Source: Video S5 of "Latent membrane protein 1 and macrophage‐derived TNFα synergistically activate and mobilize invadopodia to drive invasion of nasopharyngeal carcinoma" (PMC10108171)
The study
The authors culture human nasopharyngeal carcinoma cells, with or without Epstein–Barr virus (EBV), on a thin layer of fluorescent gelatin. They test how macrophage-derived factors and viral proteins affect invadopodia, which are actin-rich protrusions that can digest matrix.

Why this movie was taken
It is a close-up taken from Supplementary Video S2 (vehicle or TNFα), used to look at individual invadopodia in TNFα-treated, EBV-positive NPC43 cells (TNFα 10 ng/ml in the related figure). Live confocal imaging. Left panel, "Merge": FITC-gelatin (green) with LifeAct (red); dark areas in the green are where gelatin has been removed. Right panel, "LifeAct": filamentous actin alone (red; LifeAct-mCherry). In this assay invadopodia appear as punctate dots of actin. Far right: text only. The related figure's time course covers 18 h, but the interval and duration of this clip are not stated; no clock or scale bar is visible in the frames supplied.

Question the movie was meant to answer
How do individual actin-rich invadopodia behave over time in a TNFα-treated cell, and what happens to the gelatin beneath them?

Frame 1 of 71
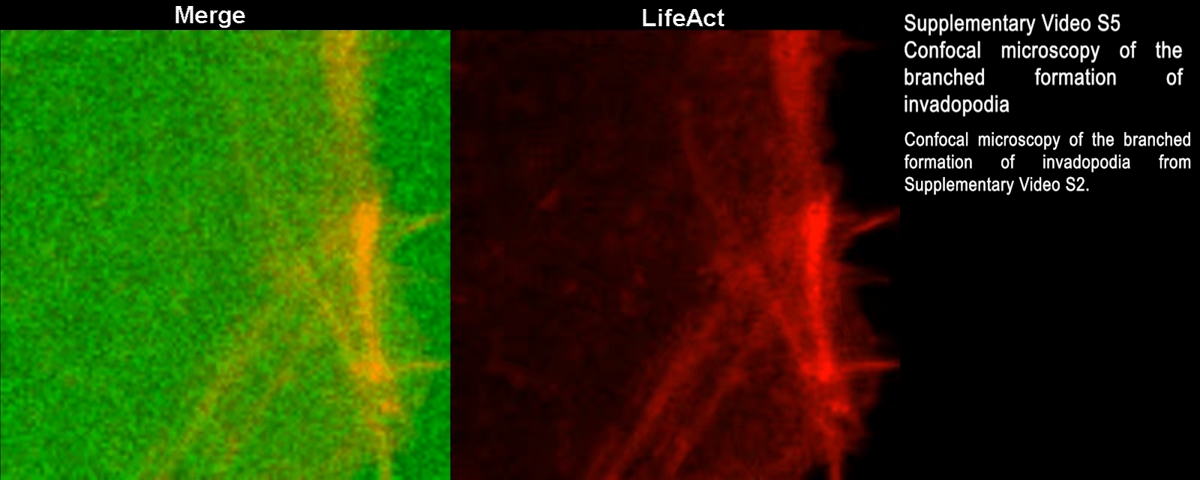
The cell is a carcinoma cell carrying EBV, spread on gelatin and exposed to TNFα, and in this stretch of its margin the actin is organised for adhesion and tension more than for matrix digestion. LifeAct marks a thick bundle along the cell margin, with straight fibres running obliquely into the cell body. These are probably contractile actomyosin cables and stress fibres, though myosin is not labelled. Beyond the bundle, a thin, weakly labelled lamella and a few spikes reach over the open matrix; they could be filopodia or retraction fibres, which a single frame cannot separate.

Invadopodia work differently. In breast cancer cells, cortactin and N-WASP build an actin precursor, which matures into a degrading protrusion as MT1-MMP is delivered to it [PMC4806363]. TNFα, a macrophage cytokine, may promote this. Because FITC is bound to the gelatin, local digestion should leave a dark hole, so the movie can test whether actin dots come before matrix loss and how long they last.

Here the gelatin under the cell is still continuous and the interior has only faint actin specks, so no invadopodium can be identified with confidence. That baseline is local: in the wider field this clip was taken from (Video S2), the cell already carries actin dots and large areas of gelatin nearby are lost.

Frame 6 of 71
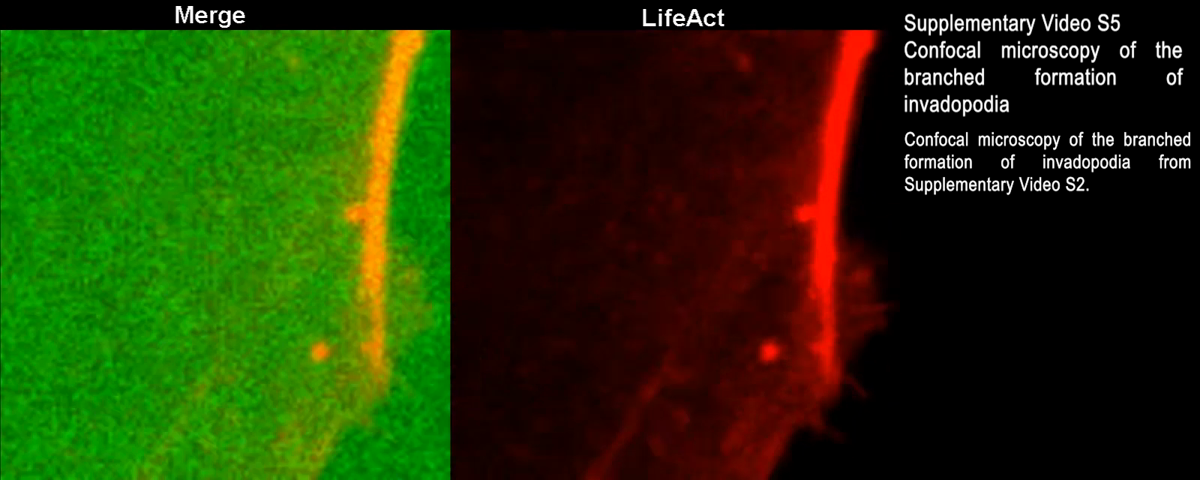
The cell has begun assembling compact actin foci just behind its margin, the first credible invadopodium candidates. One starts as a bulge on the inner face of the marginal cable near its lower end at frame 2, stands off it by frame 3, is still joined by a short LifeAct-positive link at frame 4, and is a separate round dot by frame 6. A second has just appeared against the inner face of the cable. The first dot drifts inward by about half its own width while the margin beside it shifts outward, so the gap between them widens. The dot therefore does not simply follow the edge; it probably has its own Arp2/3-driven assembly and some grip on the matrix, though an adhesion-associated actin patch would look similar.

Meanwhile the oblique stress fibres have faded and the marginal actin has tightened into a bright, smooth, inwardly curved arc, as expected of a contractile cable under tension. Whether the dots draw actin or regulators from these fibres is a guess.

The gelatin beneath both dots shows no distinct hole, so here actin assembly precedes detectable digestion; they are not yet proven degradative.

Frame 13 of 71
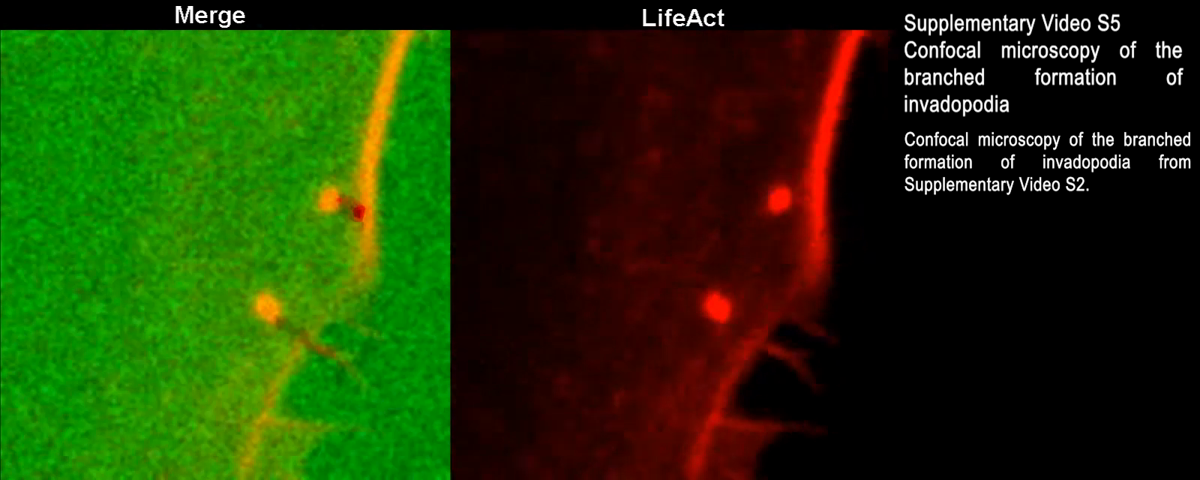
The two actin dots now qualify as degradative invadopodia: each has enlarged and brightened in LifeAct, and the gelatin beside each has lost its FITC. Small dark spots appear at the outer side of the dots around frames 8–9, a few frames after the actin foci formed, so actin assembly precedes visible matrix loss. That order fits a branched core that then recruits proteases such as MT1-MMP, although mechanical displacement of gelatin could contribute.

The dots also keep moving inward, away from the margin. The upper one leaves a hole near where it sat at frame 6, and the lower one leaves a dark streak along its path, whose outer part overlaps a thin edge fibre. These invadopodia remodel and travel, probably by adding actin on one side and losing it on the other.

Meanwhile a brief lamella collapses, the lower margin withdraws and the cable shortens, leaving spikes that are probably retraction fibres. Retraction may help draw the dots inward.

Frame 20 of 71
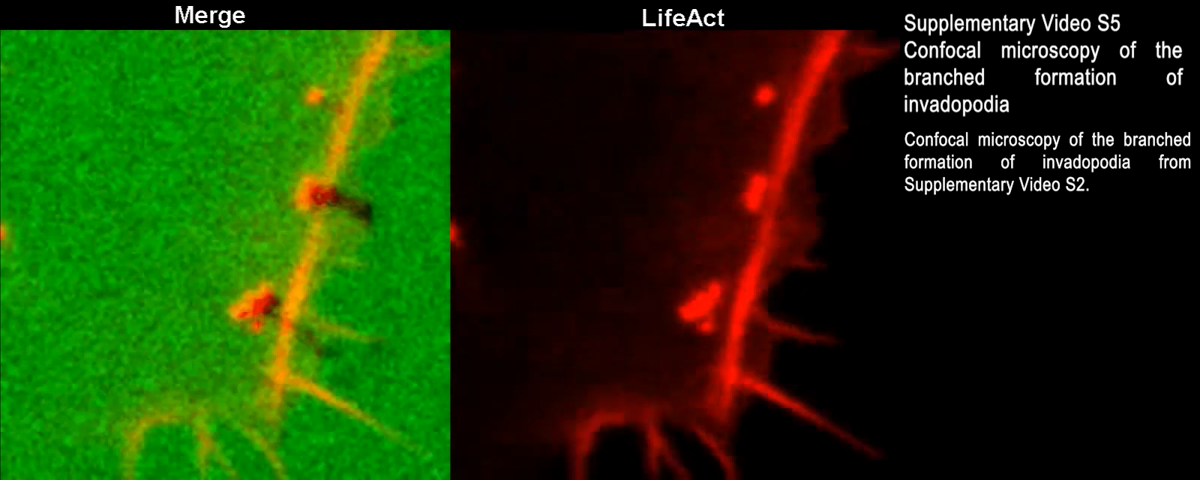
The lower invadopodium changes from a compact dot into a lobed, branching actin structure. It broadens by frame 16, appears as two foci at frame 18, is joined again at frame 19, and by frame 20 is an irregular cluster with a small satellite. This looks like reshaping around several assembly sites more than clean division, probably through local Arp2/3 nucleation and uneven turnover. The upper one elongates along the cable.

The gelatin loss grows with them: much LifeAct signal now lies over matrix lacking FITC, so digestion reaches beneath the actin itself. The upper track stays dark beyond the cable after that actin has moved inward, which supports lasting matrix loss.

A third focus is first distinct at frame 15, just inside the cable. It moves inward, and by frame 20 only a faint streak of weakened FITC lies on its outer side, repeating the actin-first order.

Beside the upper invadopodium, the cable retracts until it nearly touches it. The invadopodium shifts less, which weakens my idea that retraction draws it inward.

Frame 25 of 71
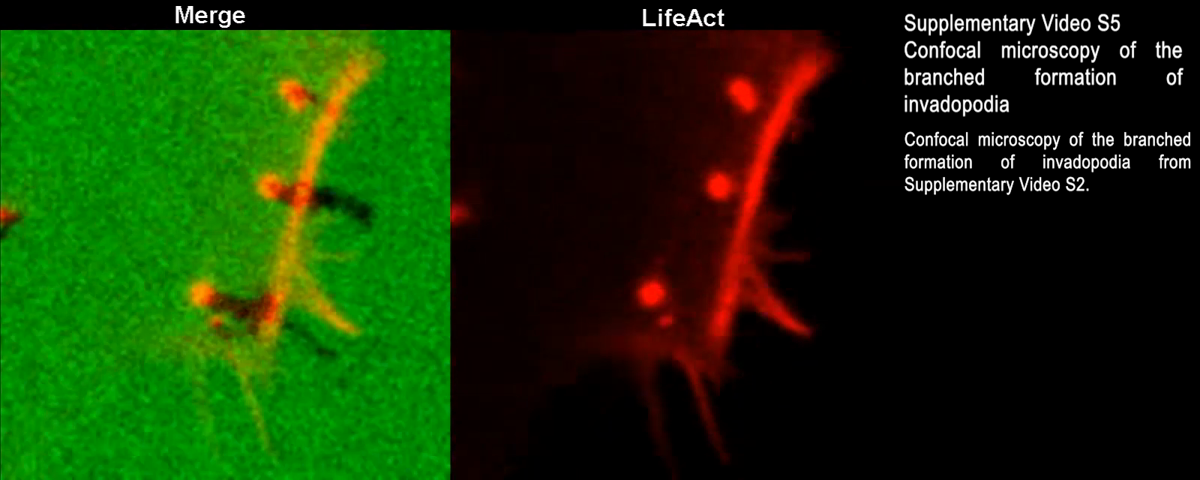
The invadopodia gather their actin back into compact cores and keep moving inward, leaving lengthening tracks of digested gelatin. The lower one loses its lobed form by frame 21, becoming a round dot with a small satellite. The satellite brightens at frame 22, then is smaller and lags behind the dot by frame 25, with a faint second streak of gelatin loss along its own path, so it too was probably degradative. The branched state was therefore transient, probably because actin turned over faster at the trailing sites than at the surviving core. The upper invadopodium likewise rounds up.

Both dots now draw away from the cable although the cable is also moving inward, so margin retraction alone cannot explain their travel. Asymmetric actin assembly, or transport with the cell's interior, remains possible. Their tracks pass beneath the cable and persist in matrix the cell has vacated, as expected of lasting proteolysis.

The third focus enlarges and elongates, and the faint streak on its outer side darkens steadily, is clear by frame 22 and obvious by frame 25. It now joins the degradative invadopodia, again with actin preceding visible matrix loss.

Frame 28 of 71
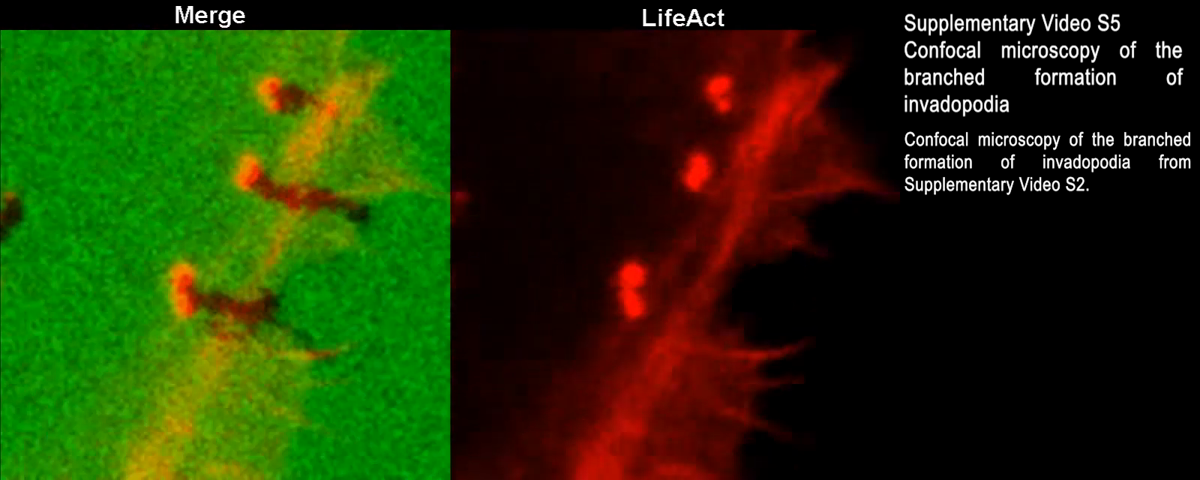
The invadopodia branch again while the cell switches from retracting to spreading. The lower satellite is gone by frame 26, then the surviving core becomes two bright foci at frame 27, still touching at frame 28. The two upper invadopodia also become two-lobed. The lower pair lies across its direction of travel, at the inner end of the digested track, suggesting that actin nucleation, probably Arp2/3-driven, has shifted to two neighbouring sites at the front. Branching therefore recurs, reversing the earlier compaction.

Meanwhile the tight marginal cable loosens into broad, weaker bundles, and a lamella with spikes spreads over vacated gelatin, probably as contractility falls and protrusion rises. The invadopodia still move inward, the strongest evidence yet that margin retraction does not drive them. Their tracks stay dark under the returning lamella.

Deeper in the cell, another actin focus brightens at frames 26–27 beside gelatin already lost, then nearly vanishes by frame 28, leaving the enlarged hole; it may have disassembled or moved out of view.

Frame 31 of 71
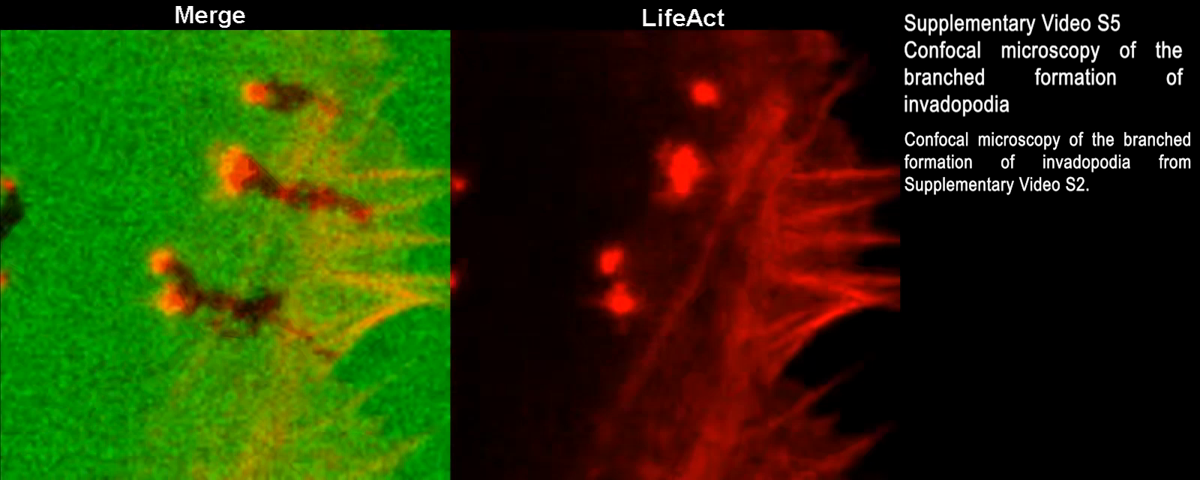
The lower invadopodium now divides into two separate actin cores, each with its own digestion front. The paired foci still touch at frame 28, narrow their junction by frame 30 and stand apart at frame 31, where the gelatin track bends between them and reaches both. Actin was probably lost at the junction while Arp2/3 nucleation continued at each core. The middle invadopodium swells into an irregular, lobed cluster, whereas the uppermost collapses to one dot, so each regulates its actin partly on its own.

All three shift inward by similar amounts while the lamella spreads rapidly outward. That favours a shared influence, such as cytoskeletal flow, but the diverging pair also needs local assembly.

The old cable thins to a stranded fibre, and new radial bundles extend from the advancing edge, probably supporting adhesion and protrusion. The older tracks stay dark beneath it.

Deeper in the cell, actin brightens again beside the hole, so the focus I thought might have disassembled may have been renewed or moved back into view.

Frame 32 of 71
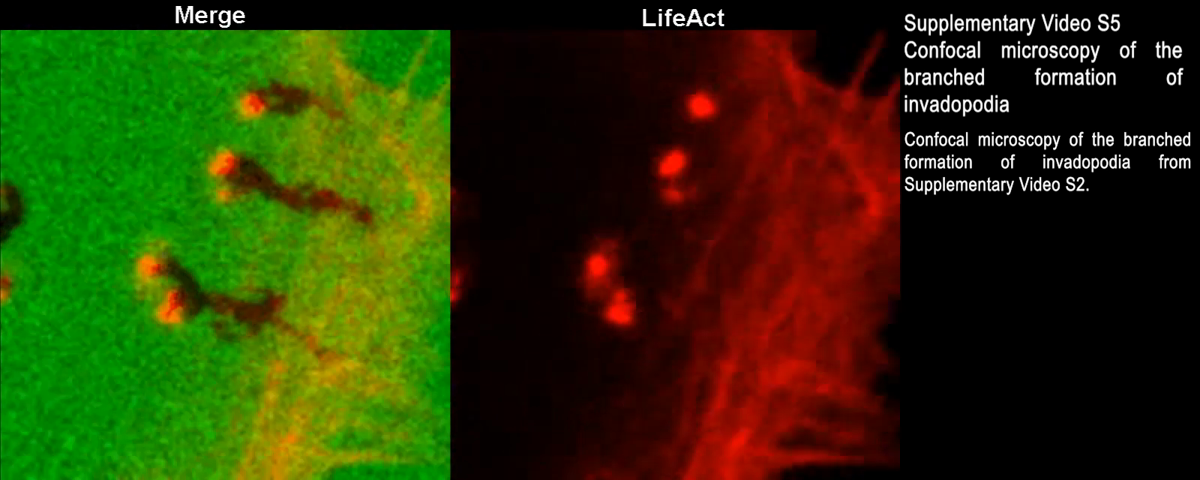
The middle invadopodium resolves from a swollen, lobed cluster into a compact main core and a weaker satellite beside it. A faint LifeAct link still joins them, so this looks like uneven actin loss within one structure, probably with Arp2/3 nucleation favoured at the brighter site. Whether the satellite will survive is open, since an earlier one disappeared.

The lower pair stays separate. Its upper core advances inward more than its partner, and the gelatin track now forks, with a dark arm leading to each. Both daughters therefore appear to remain degradative. This unequal movement supports local assembly on top of any shared flow. The uppermost invadopodium stays a single dot.

At the margin, the lamella fills the gaps between the radial bundles, which give way to a diffuse actin meshwork, as expected of branched-actin spreading. The old tracks remain dark beneath it. Deeper in the cell, the renewed actin beside the upper hole is lost again while the hole persists.

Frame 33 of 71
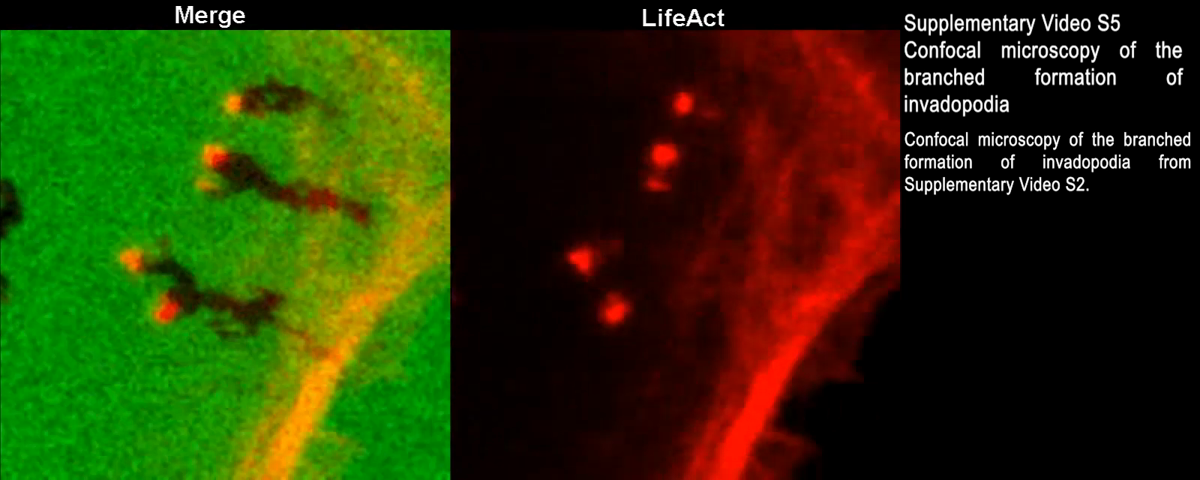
The cell abruptly switches back from spreading to retraction. The diffuse lamella that filled the margin at frame 32 collapses along its lower part, and its actin gathers into a thick, bright cable along a newly concave edge, leaving only weak, ragged remnants over the matrix outside. This probably reflects renewed actomyosin contraction with loss of adhesion, though neither is labelled.

The invadopodia keep moving inward through this reversal, as they did during spreading, so the margin's direction does not set theirs. Their steps differ: the uppermost dot and the upper core of the lower pair travel furthest, while the lower core barely moves. This favours actin turnover at each core over one uniform flow. The lower pair therefore diverges further, and the gelatin arm behind its faster core lengthens.

The middle satellite loses its actin link to the main core and shrinks, so it may be disassembling. Deeper in the cell, the remaining actin focus disappears from view, leaving a dark hole in the gelatin.

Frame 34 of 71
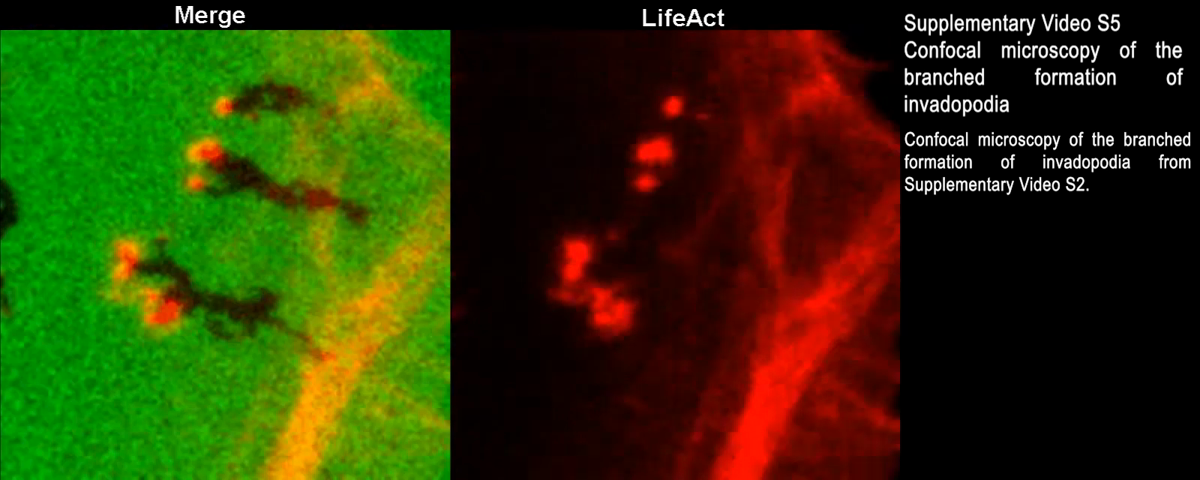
The invadopodia enter another burst of branching, now at several sites at once. Both daughters of the lower invadopodium enlarge: the upper core becomes two stacked foci, the lower one a lobed cluster, and weaker LifeAct-positive actin again bridges them. Their separation was therefore not final; new actin, probably Arp2/3-nucleated, has filled the gap. The middle main core also becomes two-lobed, and its satellite rounds up and brightens, so my suggestion that it was disassembling was wrong. The uppermost stays a single dot, so the burst is not uniform.

Much of the new actin at the inner front, especially in the upper lower-pair core, lies over gelatin that still fluoresces, with the digested track behind it. Assembly again leads matrix loss.

At the margin, the lower cable broadens and a lamella with radial fibres re-forms outside it, while the uppermost edge withdraws. Retraction was thus brief and local, probably reflecting uneven contractility along the edge.

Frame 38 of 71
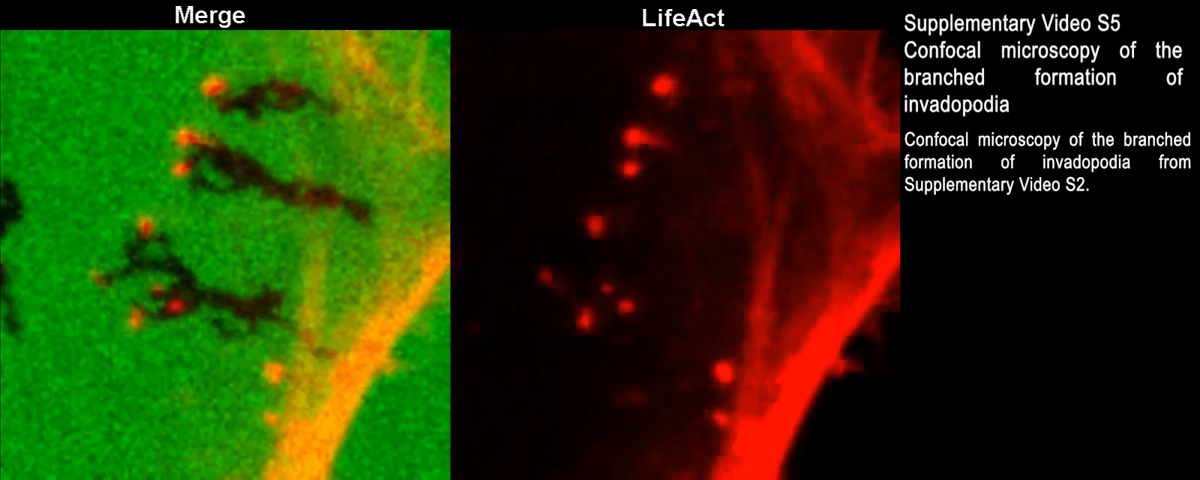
The lower invadopodium converts its burst of branching into a scattered family of small actin cores. By frame 36 its bridging actin has gone and the lobed clusters have broken into separate dots; at frame 38 there are five. Three sit at or near the tips of a digested track that now has several arms, and two weaker ones lie over gelatin already lost, so splitting widens the area of digestion. Actin was probably lost between the nucleation sites while the cores survived. One core sprouts radiating fibres only at frame 37, then shrinks to a faint dot, suggesting very rapid actin turnover.

The family now fans out, and its uppermost core turns away from the inward path, so shared inward flow cannot dominate here. The middle pair briefly merges, then separates again.

At the margin, the lamella retracts and a dense cable re-forms. Two new actin foci arise against its inner face and then stand apart, over gelatin that is still intact, so they are only candidate invadopodia.

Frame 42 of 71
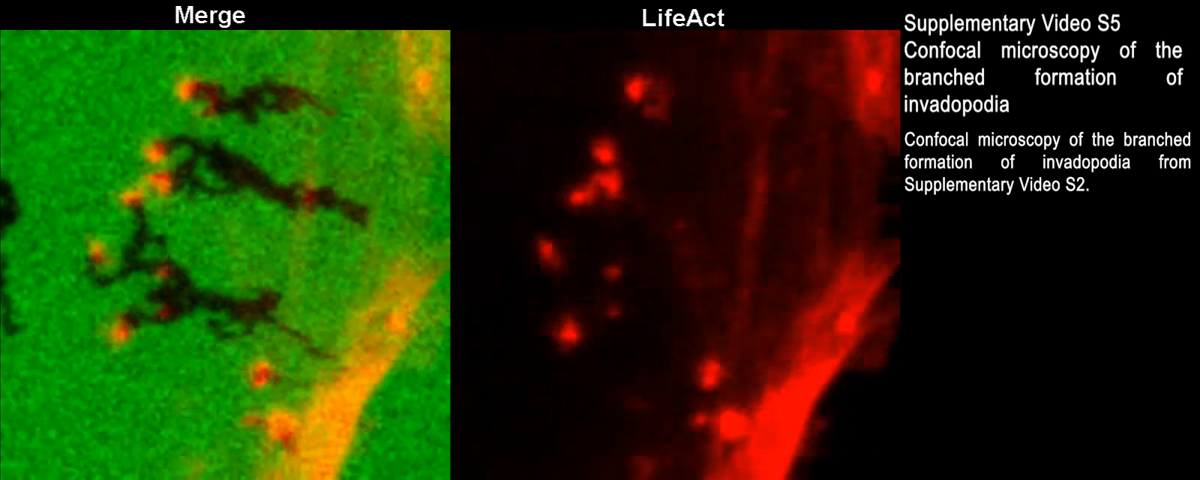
The invadopodia now converge as well as split. The uppermost core of the lower family swells at frame 39, compacts by frame 40 and, at frame 42, touches the lower core of the middle pair. A core from one lineage has thus reached another, its digested track trailing behind it; whether their actin networks truly fuse cannot be resolved. The leftmost core also turns toward this group, so cores steer partly independently of inward flow.

Turnover is uneven. Cores at the track tips, facing intact gelatin, stay bright or brighten, while the two over already digested matrix fade. Matrix contact may sustain actin assembly, but this is a guess. Lateral actin extensions from several cores at frame 39 vanish by frame 40, again indicating rapid turnover.

Beside the cable, the upper candidate becomes two-lobed and the lower one enlarges with a satellite. The gelatin at their outer sides starts to darken at frames 39–40 and by frame 42 has lost more than half its signal at the darkest points, so both are now degradative, again with actin first. The cable's upper part loosens as a lamella spreads again.

